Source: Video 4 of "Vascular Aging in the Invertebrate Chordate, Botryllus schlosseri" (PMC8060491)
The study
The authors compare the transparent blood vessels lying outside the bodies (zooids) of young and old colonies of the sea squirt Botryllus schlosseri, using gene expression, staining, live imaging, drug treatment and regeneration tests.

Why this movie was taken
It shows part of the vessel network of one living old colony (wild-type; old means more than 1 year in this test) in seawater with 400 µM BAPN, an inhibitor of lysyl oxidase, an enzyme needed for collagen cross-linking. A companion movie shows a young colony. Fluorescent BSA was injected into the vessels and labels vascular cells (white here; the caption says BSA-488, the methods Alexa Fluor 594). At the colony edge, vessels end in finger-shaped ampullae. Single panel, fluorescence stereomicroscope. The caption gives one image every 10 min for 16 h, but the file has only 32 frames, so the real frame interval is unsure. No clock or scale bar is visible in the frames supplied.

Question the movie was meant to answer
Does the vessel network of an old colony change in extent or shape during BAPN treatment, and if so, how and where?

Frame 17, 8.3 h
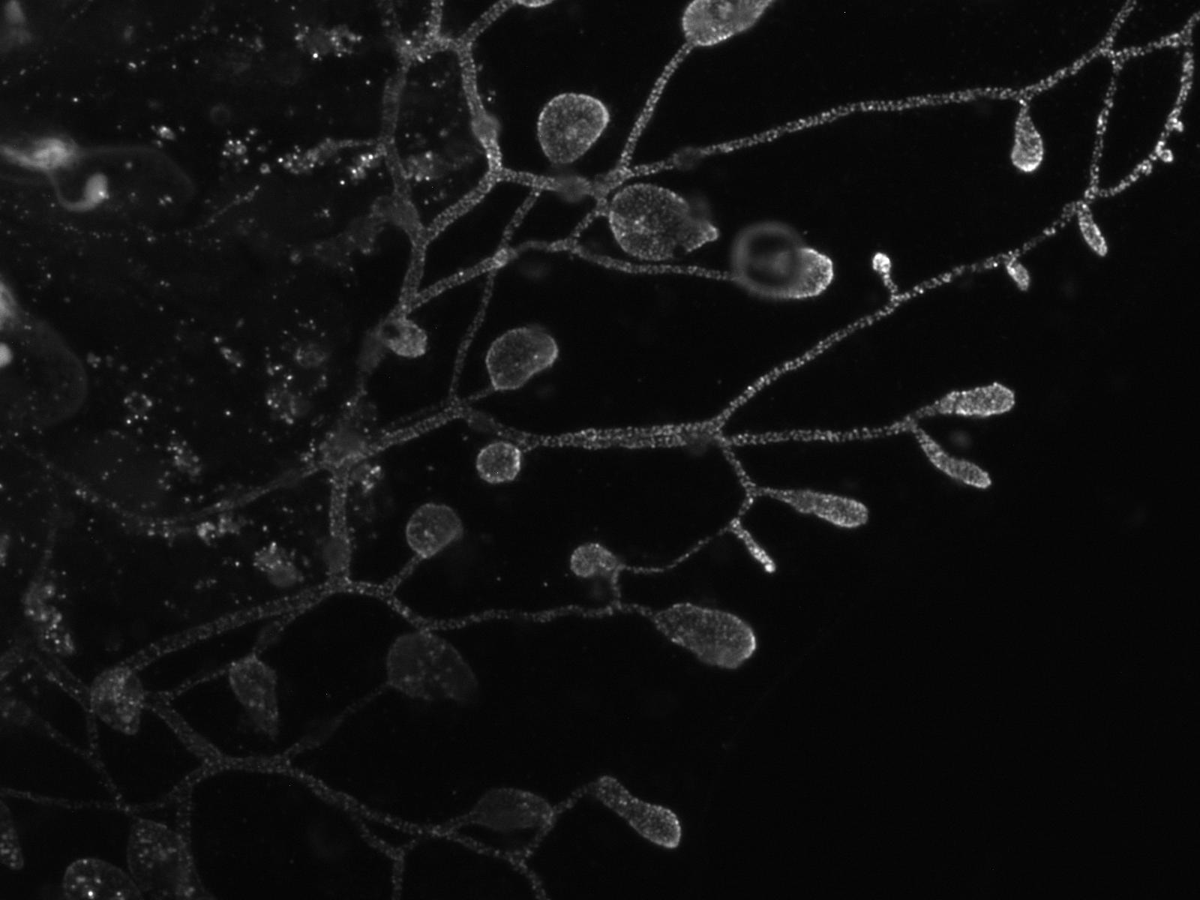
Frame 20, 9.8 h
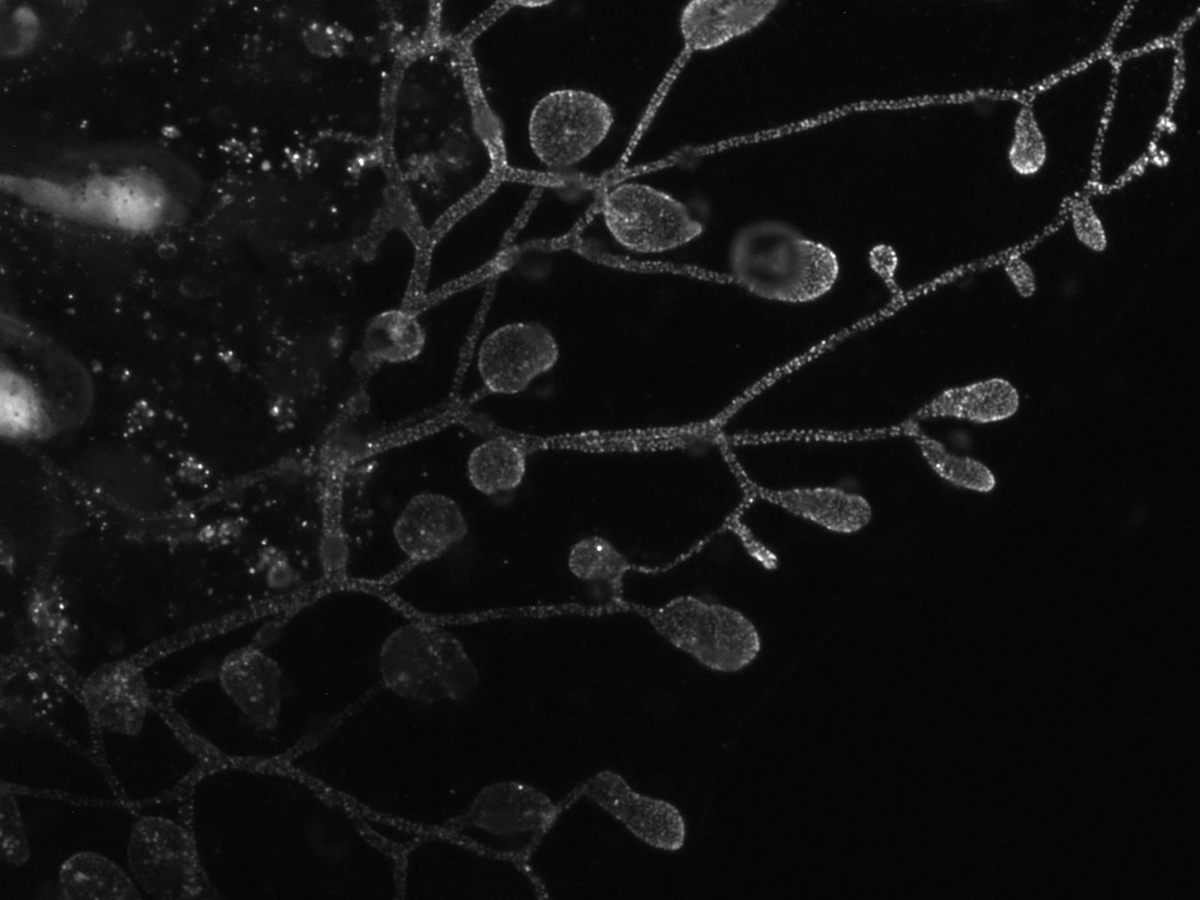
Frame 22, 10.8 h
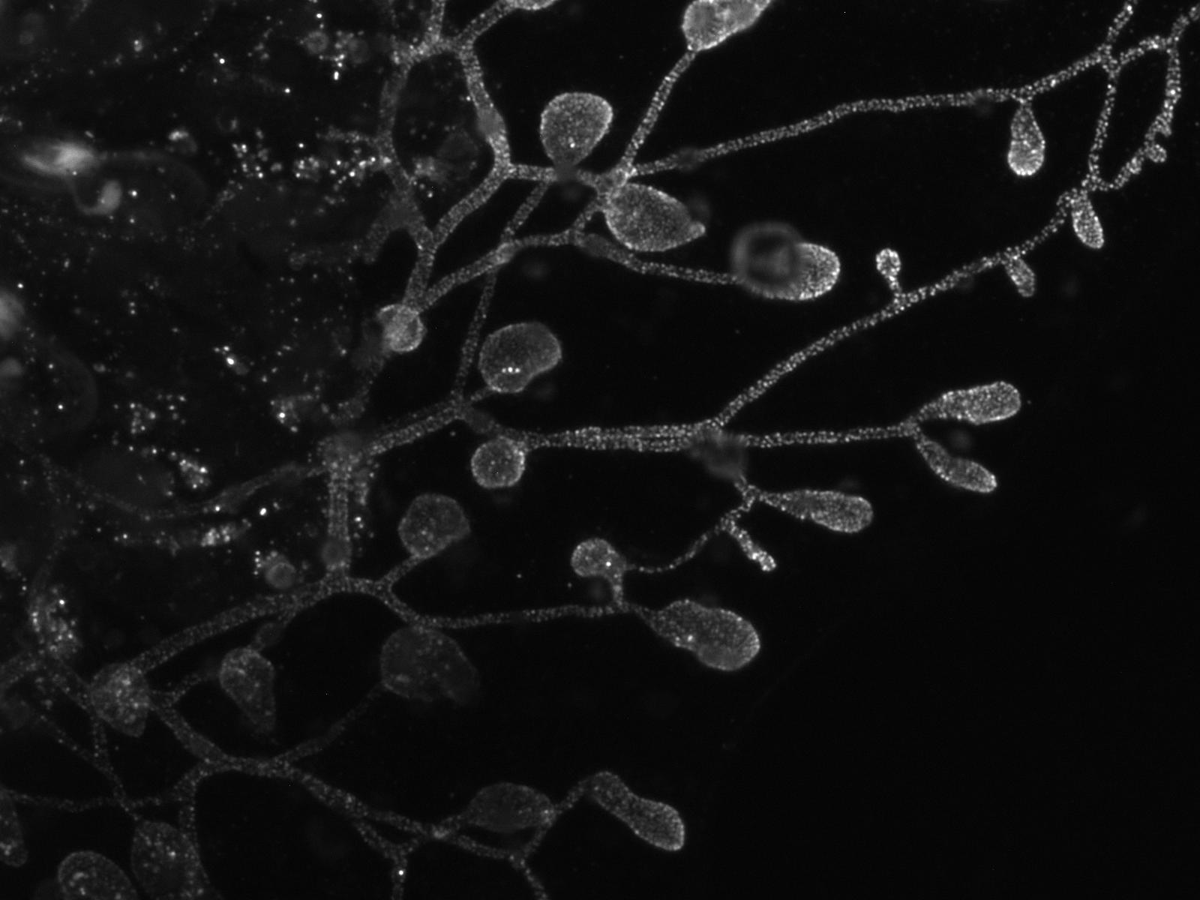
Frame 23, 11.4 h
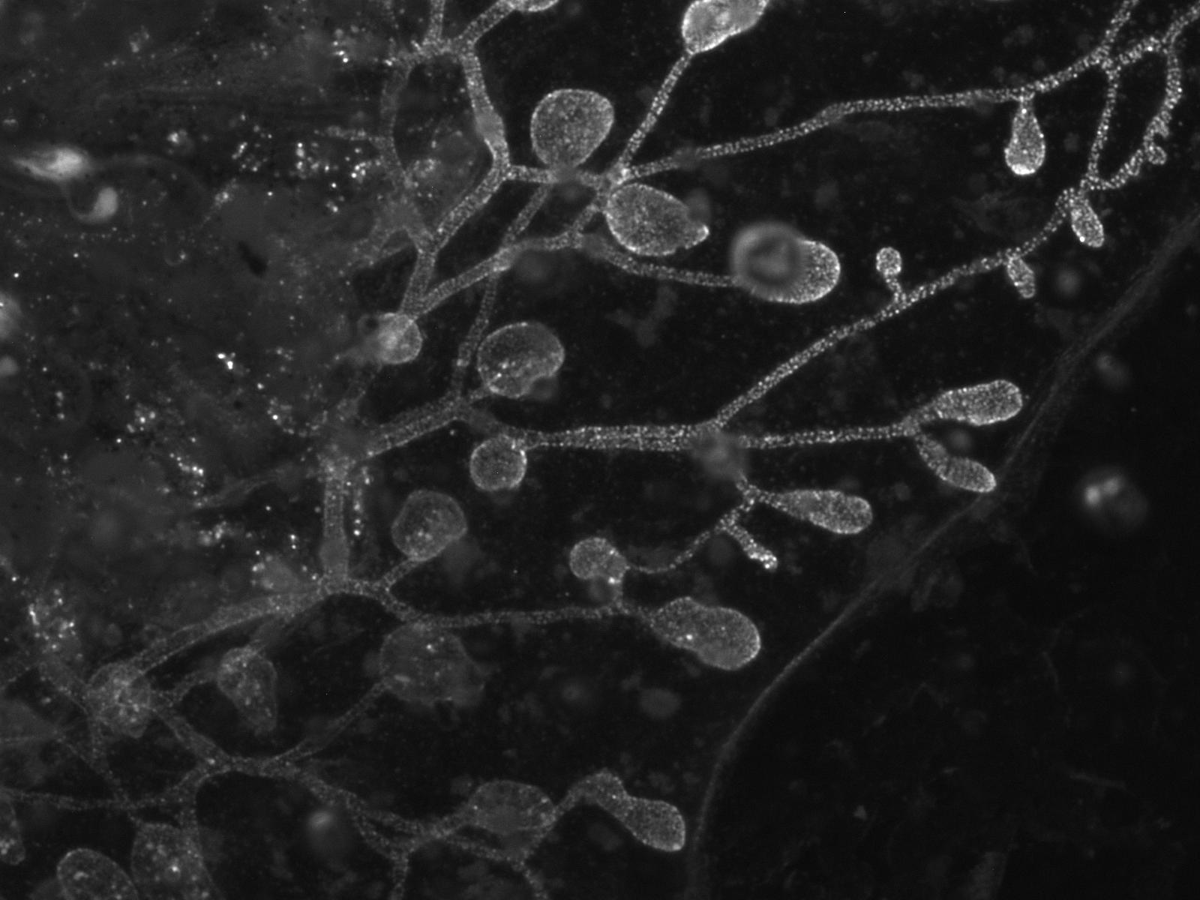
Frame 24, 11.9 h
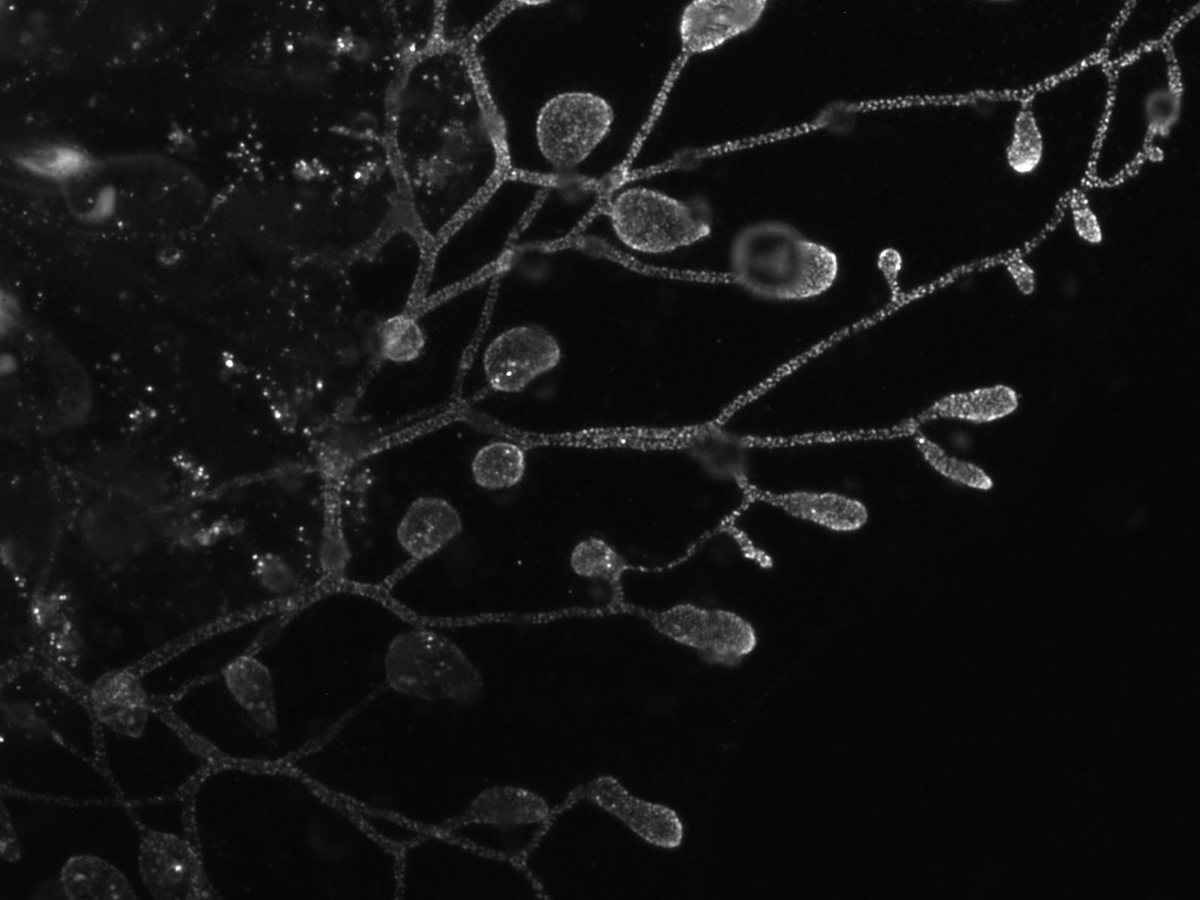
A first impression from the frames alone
Two zooids show a broad bright internal mass in the same frame, and both lose it by the next. At 9.8 h each of the two zooids contains a large, bright, rounded mass with small dark spots; in the upper zooid it hides the stomach-like body and its hook. By 10.3 h both masses are gone, the hook is dimmer than before, and it recovers by 10.8 h. Vessels and labelled dots between the zooids stay sharp, so a change of focus or lamp across the field does not explain it. A coordinated body contraction that lifts or swells the gut, or a shared filling or emptying of the gut, could do it (inference). Zooids of a colony share circulation and can contract together (established), but which tissue lights up is unknown.

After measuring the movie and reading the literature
Sea squirt zooids light up inside nearly together
In one colony filmed for 16 hours, two sea squirt bodies showed a large glowing mass inside in the same frame and a third did so one frame later, which suggests that neighbouring bodies shifted or partly emptied glowing gut contents at nearly the same time.

The tests that would settle this are missing. There are no full-rate images or untreated control, and the cropped zooids rule out a dye balance. A test for label loss held in only one of three zooids.

The observation itself is real. In frame 20 two zooids at the inner edge hold a broad bright mass, five to six times brighter than the same place in frame 19, and gone in frame 21. A scan of all frame pairs finds nothing else as large. Vessel sharpness, brightness and position are stable.

The first reader missed a third zooid at the top-left corner. Its hook is visible in frame 20, is replaced by a bright mass in frame 21, and is faint in frame 22. So 3 of 3 visible zooids had one such event, within one frame of each other, but not all in the same frame. The lag also argues against one faulty exposure.

The hook is probably the pyloric caecum, a pouch of the stomach, and the bright body the adjoining gut; this rests on shape and published anatomy. Both brighten from near background, so label seems to collect there, although autofluorescence was not tested. During the event the bright body leaves its usual place and the mass appears elsewhere.

Was anything discharged? Hook peaks fall in all three, but integrated signal is less generous. Zooid 3 loses signal lastingly (z about -3.6). The upper hook shows its largest fall of the movie but is back by frame 22. The lower hook's fall is within its usual variation, and its dimmer peak may reflect spreading. I therefore put displacement with partial discharge at 45% and contraction or shape change alone at 35%. The compartment holding the mass is not identified.

Coordination rests on one episode. Three random single events would fall within one frame with probability 0.0066, calculated after the fact. Against coupling, the two main zooids are uncorrelated outside the event, and single hooks dim or vanish alone in frames 7, 9 and 12. A disturbance could be the trigger: stray light appears in frame 23, though afterwards. Neither BAPN nor age can be implicated.

None of the other three movies has a readable gut. The paper does not mention the event; Figure 6 shows only start and end. Nearly simultaneous siphon closure in sister zooids is known (PMC9720745); what is left as new is the gut displacement and its lag. Imaging whole zooids every few seconds, treated and untreated, injected and uninjected, would decide.

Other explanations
1. Contraction or shape change that moves the gut into view, with no emptying (about 35%). For: patches return next frame; 2 of 3 zooids show no lasting loss; sister zooids are known to close siphons together (PMC9720745). Against: lasting loss in zooid 3; no visible shrinkage of outlines, though the automatic outline fit jumped at frame 20 in the upper zooid (190 to 232) and is unreliable there, and outlines lay 6-12 px further out in frames 21-22. A contraction of seconds would rarely be caught in 3 of 3 zooids by 32 snapshots.

2. External disturbance as the trigger (about 30%; compatible with either form). For: stray light in frame 23. Against: it comes later, with no mass in that frame; untested.

3. Independent gut cycles coinciding by chance (about 10%). For: hooks of the two main zooids are uncorrelated outside the event (r 0.06) and single-hook changes occur. Against: 0.0066 for three random single events falling within one frame (post hoc).

4. Focus, lamp, splice or display artefact (under 5%). Against: stable vessel field; zooid 3 fires in another frame. A local depth change of the zooids cannot be excluded and belongs to rival 1.

5. BAPN toxicity or approaching zooid death as a contributing cause (about 10%). For: zooid 3 and the lower zooid change shape in frames 28-32. Against: gut signal rises again in the upper and lower zooids. Untested without a control.

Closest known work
PMC9720745 (opened, passages read), nearest: B. schlosseri sister zooids sometimes close siphons nearly simultaneously without stimulation (25 experiments, 12 clones). Same: near-synchronous zooid behaviour. Left as new: displacement of labelled gut contents in 3 of 3 visible zooids, with one lagging by a frame. We do not know that these three belong to one module.
PMC13596531 (opened, passages read; preprint): siphon reflex, and ciliary arrest in the gut on vibration. No coordinated gut emptying in the passages read.
PMC4006837 (opened, passages read): gut anatomy, and synchronous contraction and resorption of zooids at take-over. Different: developmental and irreversible.
Ten searches found no paper on synchronous gut discharge or injected albumin reaching the Botryllus gut; the search matches only titles and abstracts.

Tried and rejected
- Label loss in all three zooids, claimed from peak brightness: narrowed after integrated measurement to 1 of 3 lasting, 1 brief, 1 not shown.
- Whole-field focus, lamp or drift change: rejected.
- Hook blur as the cause of dimming: a first edge measure on unopened images suggested more blur after the event (0.119 to 0.097); a second measure gave little change in the upper and lower zooids (0.115 to 0.107; 0.128 to 0.116) and more in zooid 3 (0.138 in frame 20 to 0.093), so blur may contribute there.
- Ampulla areas as a sign of colony-wide contraction: too noisy.
- Steady coupling between zooids outside the event: none (hook r 0.06, patch r -0.01).
- Replication in Videos 1-3: no readable gut.

